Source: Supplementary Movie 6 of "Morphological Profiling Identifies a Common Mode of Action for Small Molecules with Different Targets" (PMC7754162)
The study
The authors profile small molecules by the cell shapes and stains they produce in human osteosarcoma U-2OS cells, using the iron chelator deferoxamine as the query, and then test selected reference compounds in other assays.

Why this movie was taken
It belongs to a live-imaging set of U-2OS cells given DMSO (control) or one of several reference compounds. Here the treatment should be 3.33 µM topotecan, an annotated DNA topoisomerase 1 inhibitor. Grey is the transmitted-light image; red is propidium iodide, added to detect dead cells. Single panel, IncuCyte S3 system, one image every 2 h, printed clock from 0d 0h to 3d 4h. Field 1.75 x 1.29 mm; scale bar 400 µm.

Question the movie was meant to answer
How do growth, division, shape and survival of the cells develop over time under this treatment?

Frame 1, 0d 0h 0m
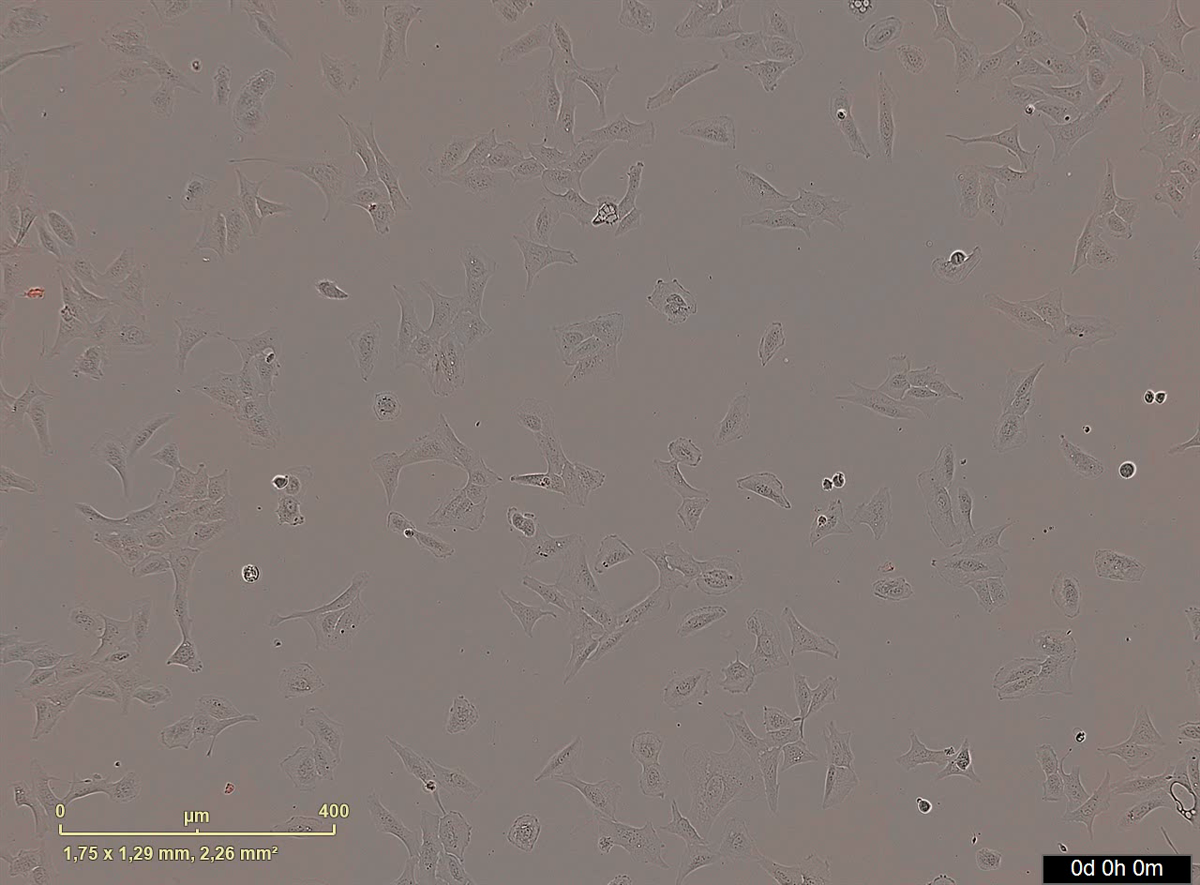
These are human U-2OS osteosarcoma cells, which grip the dish through focal adhesions, crawl using actin-driven protrusions, and in unperturbed culture divide roughly once a day. To divide, a cell rounds up, splits and re-spreads, so bright round bodies and pairs can mark mitosis. Propidium iodide enters only cells whose plasma membrane has failed, so it reports late death and misses early apoptosis.

The likely drug, topotecan, traps topoisomerase 1 on the DNA it has nicked. In other work, replication forks that hit these complexes produce double-strand breaks and activate ATR and ATM. U-2OS cells retain wild-type p53, which can then induce p21. The movie can therefore test whether cells keep dividing, arrest while still growing in size, or die.

At the start the population looks healthy and sparse. Most cells are flat, spindle-shaped or polygonal, with visible nuclei, and sit singly or in small, loosely touching groups with plenty of free space, so crowding should not limit growth. A few rounded cells and tight pairs are probably dividing or newly divided, though some could be dying or poorly attached. Propidium iodide marks only a few small objects, so membrane failure is rare. Any drug effect on shape or number has yet to appear.

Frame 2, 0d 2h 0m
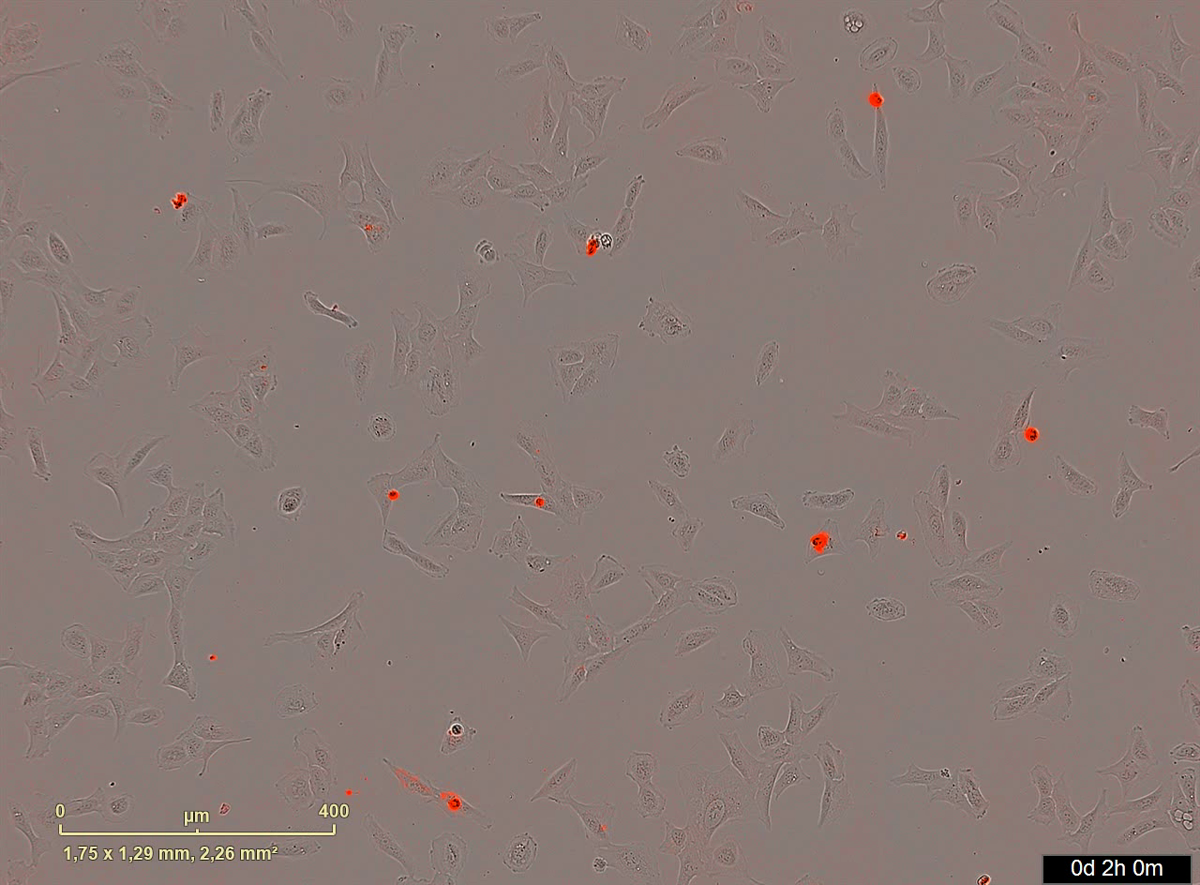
Several cells caught in or just after division at the start are now settling back down. Some refractile round pairs have given way to flat, attached cells, including small adjoining ones that are probably new daughters. This fits mitosis finishing normally: cells already past S phase carry no replication forks to collide with trapped topoisomerase 1, so they could complete division even if topotecan is acting.

Propidium iodide now brightly labels about ten bodies, mostly compact and round and perched on or beside healthy spread cells. Some were already present as dark, compact bodies at the first time point, so those cells were probably dying or dead before any drug response could develop. They may have lost membrane integrity since, or the dye may only now have equilibrated. The earlier reading that membrane failure was rare may therefore have been an underestimate.

Most cells remain flat, dispersed and modestly motile, with no obvious enlargement, so arrest cannot yet be judged.

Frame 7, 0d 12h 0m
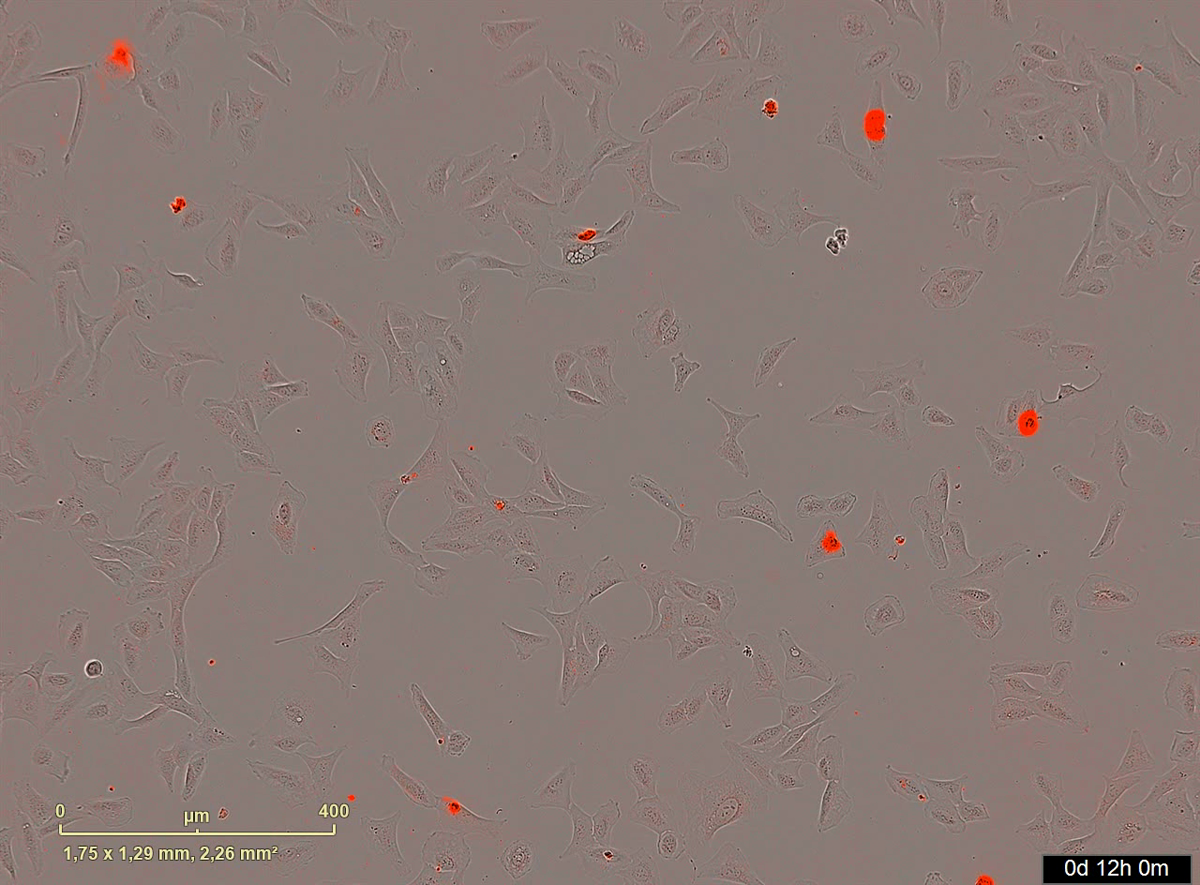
Division has become infrequent but is not abolished: cells stay attached, crawl and reshape, and their number rises only slightly over ten hours, when unperturbed U-2OS should have grown noticeably. At least five cells complete division. A round pair at 2 h spreads into two cells by 4 h, two contracted cells at 8 h are each two flat cells by 10 h, and a tight pair and one of two smooth round cells at 10 h have spread as two cells by 12 h. Another smooth round cell and a blebbing round pair are present at 12 h. Two-hour sampling can miss short mitoses, so the true count is higher. In other work on MCF-7 cells, topotecan blocked mitosis from S phase while many G2 cells still divided (PMC2747574), so these may be cells that were already past replication. Checkpoint signalling through ATR/ATM would explain the shortage of others, although these images cannot show the damage itself.

Death remains limited. Most propidium iodide-positive bodies are the same corpses as before. Two swell or spread while neighbouring cells stay intact, probably as nuclear contents loosen and bind more dye, though signal saturation may exaggerate their size. One new dead cell appears near the edge by 8 h, and another cell is blebbing and admitting dye at 12 h. Some living cells look somewhat broader and flatter, but consistent enlargement is not yet established.

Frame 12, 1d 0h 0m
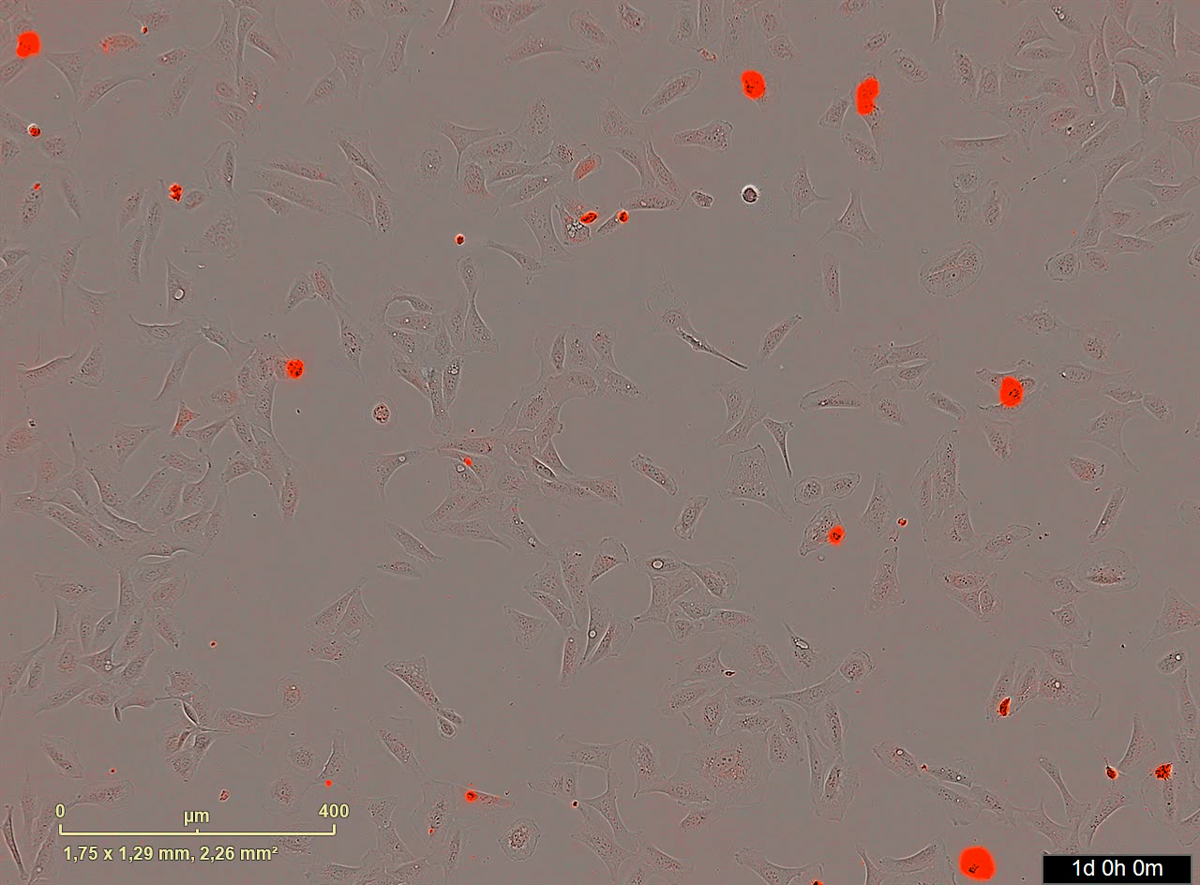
The population is now largely arrested, and death has begun to outpace the few divisions. A blebbing round pair at 12 h flattens into two separate motile cells by 14 h, so it was finishing cytokinesis rather than dying. Isolated round cells at 20 and 24 h may be mitotic, but single frames cannot exclude early death. Cell number is at most slightly higher after a full day. In the paper's DMSO movie, by contrast, round mitotic cells are common throughout and the cell-covered area nearly doubles by 22 h.

At least eight cells, scattered singly, collapse or admit propidium iodide between 14 and 24 h, more than in the previous twelve hours. One left of centre is rounded and propidium iodide-negative at 16 h, positive by 20 h, and larger in dye area by 24 h. Three die near the lower right, two of them shrinking first and taking up dye later. One of two daughters born at 2 h collapses at 16 h and admits dye by 22 h, while its sister stays spread. This order suggests apoptosis followed by secondary membrane failure, plausibly in cells with the heaviest replication damage. Most neighbours stay attached and crawl, some looking broader, consistent with p53/p21-supported arrest while cell growth continues.

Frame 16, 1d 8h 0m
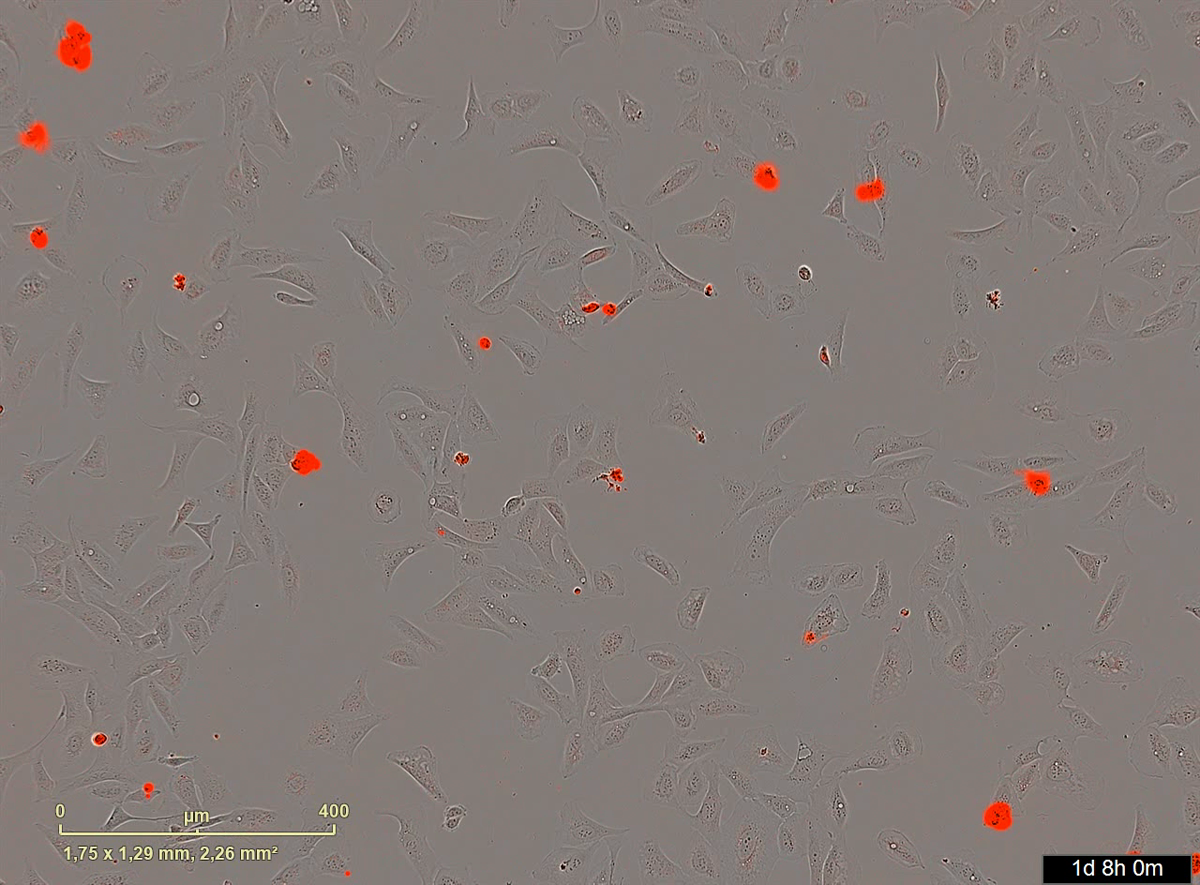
Cell death now comes in a burst, and in this interval it looks more clearly apoptotic. Between 1d 4h and 1d 8h, at least six spread cells in the centre and right of the field collapse, adding to the scattered deaths under way since about 16 h. A triangular neighbour of a new cell pair goes from flat at 1d 4h to blebbing at 1d 6h, then to a compact, propidium iodide-negative sphere. Another blebbing cell takes up dye only by 1d 8h. Fast contraction with late membrane failure suggests caspase-driven execution, although no caspase marker was used. The delay is consistent with unresolved DNA breaks gradually tipping p53 signalling from arrest to death, but that is inference.

The round cell at 24 h was mitotic: by 1d 2h it has become two flat daughters, which both survive to 1d 8h. Division therefore persists, but rarely, and most cells remain spread and attached. Most of the corpses near the upper-left corner came into view when the field shifted, so they are not new deaths.

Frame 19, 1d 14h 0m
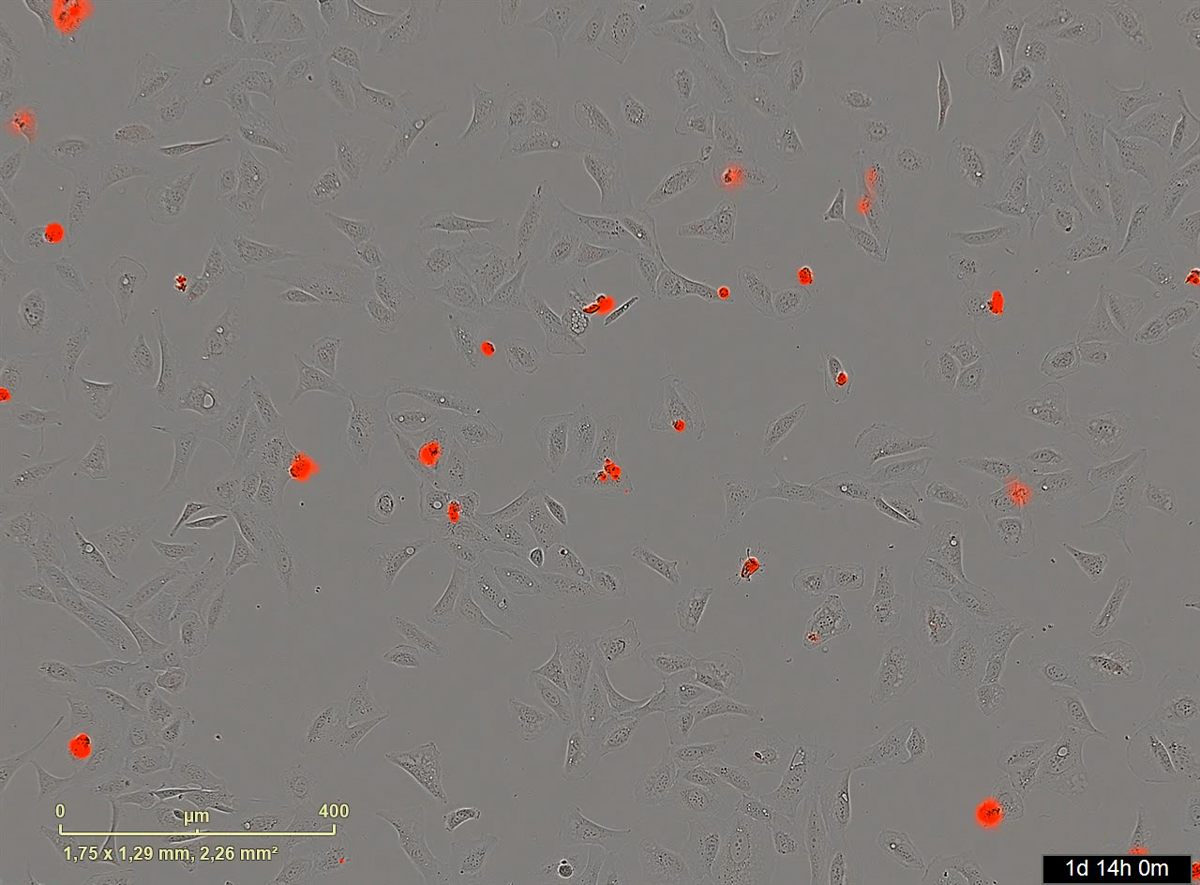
The burst of death is now completing more than widening. Cells that collapsed before 1d 8h lose membrane integrity one by one: the blebbing cell right of centre takes up propidium iodide by 1d 10h, while the compact sphere beside the daughter pair marks faintly by 1d 12h and strongly by 1d 14h. This variable lag fits apoptosis ending in secondary necrosis, without nearby phagocytes to clear the corpses.

I see only a few new collapses. One large spread cell below centre becomes a blebbing cluster by 1d 10h and is dye-positive by 1d 12h. The burst seen at 1d 8h has therefore not clearly continued. Several older corpses blur and fade while fresh ones stay bright, probably because their DNA is degrading or dispersing, although background dye signal also falls across the field over these hours. Dye area may therefore undercount cumulative death.

Most survivors remain flat and attached, including both daughters and a tight trio that stays three cells. One round cell at the lower edge could be mitotic or dying. Durable arrest still dominates.

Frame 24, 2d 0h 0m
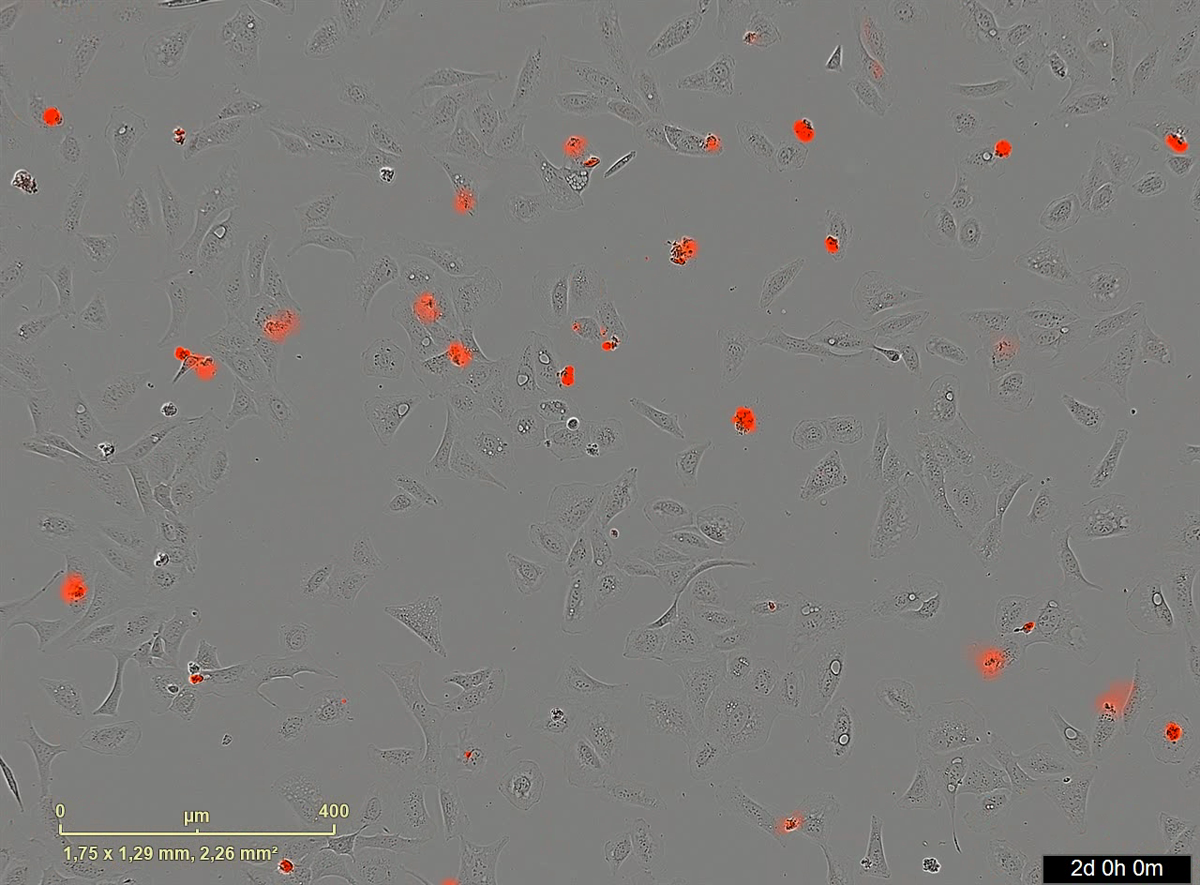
Cell death is spreading again, so the lull I suggested at 1d 14h looks more like a pause than the end of the wave. Left of centre, one of two neighbouring spindle cells collapses into a blebbing ball by 1d 16h, begins taking up propidium iodide by 1d 18h and is strongly positive by 1d 20h. A cell beside it follows within hours. Another blebs at 1d 18h yet still excludes dye at 2d 0h, so the apoptosis-like collapse can precede membrane failure by about 2 h to more than 6 h. Several fresh dye-negative bodies at 2d 0h mean propidium iodide lags actual death. The field has shifted, so corpses newly visible along the lower edge don't count.

A smooth round cell right of centre at 1d 18h leaves no clear daughter pair; it may have re-spread undivided. Most survivors stay attached, many broad and granular, consistent with continued growth during p53/p21-type arrest, while unrepaired breaks probably kill cells asynchronously.

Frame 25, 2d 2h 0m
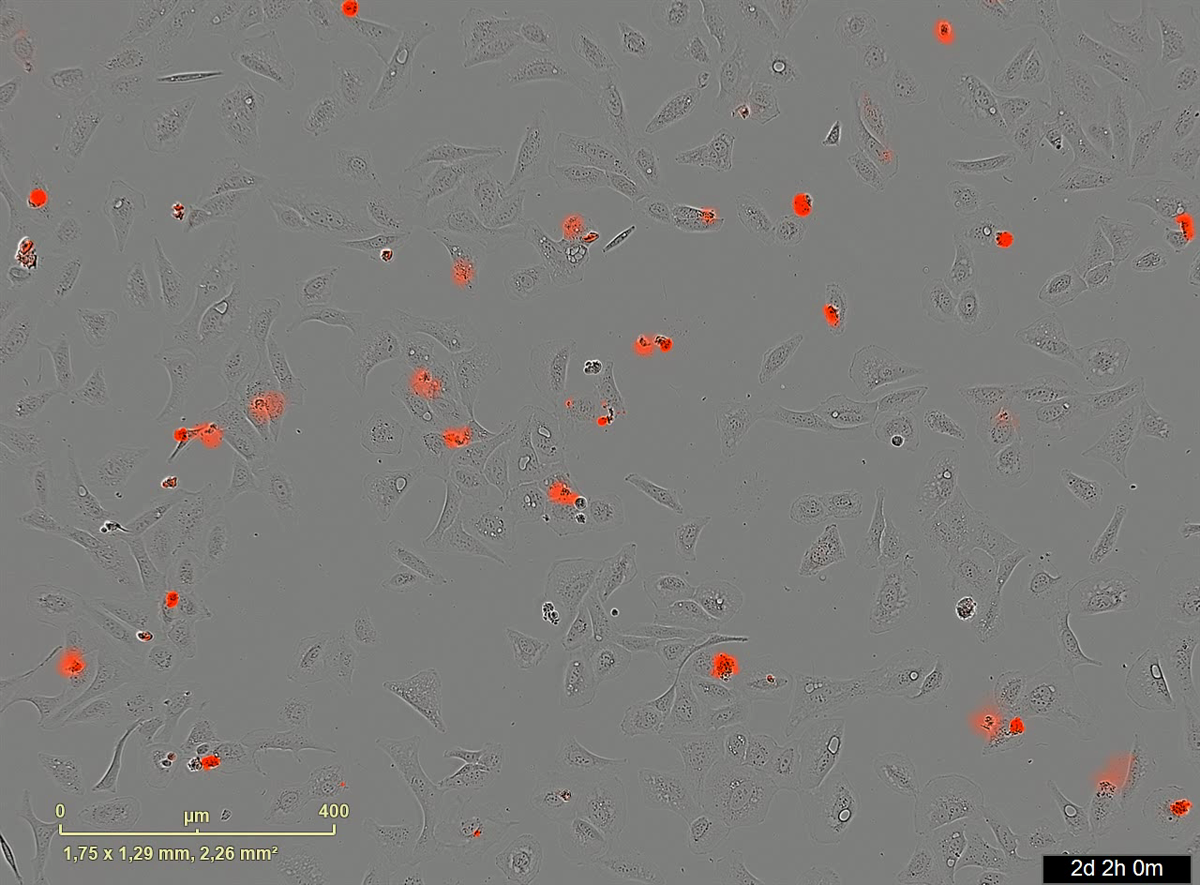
Membrane failure is catching up with earlier collapses while new cells begin to die. At least four compact bodies on the left that excluded propidium iodide at 2d 0h now begin to take it up, including the shrunken cluster near the left edge and the small sphere left of centre. This confirms they were already dying rather than mitotic, although another nearby still excludes the dye. Several failing within one interval may simply reflect their similar age.

Three new dye-negative blebbing bodies, two near the centre and one to the right, occupy places where cells were spread two hours earlier. This fast collapse with intact membranes again suggests apoptosis, probably as persistent DNA breaks push individual cells past their threshold. Some loose corpses seem to have drifted, and positive ones along the newly revealed upper edge aren't new deaths. No clear division appears; most survivors stay flat, attached and apparently arrested.

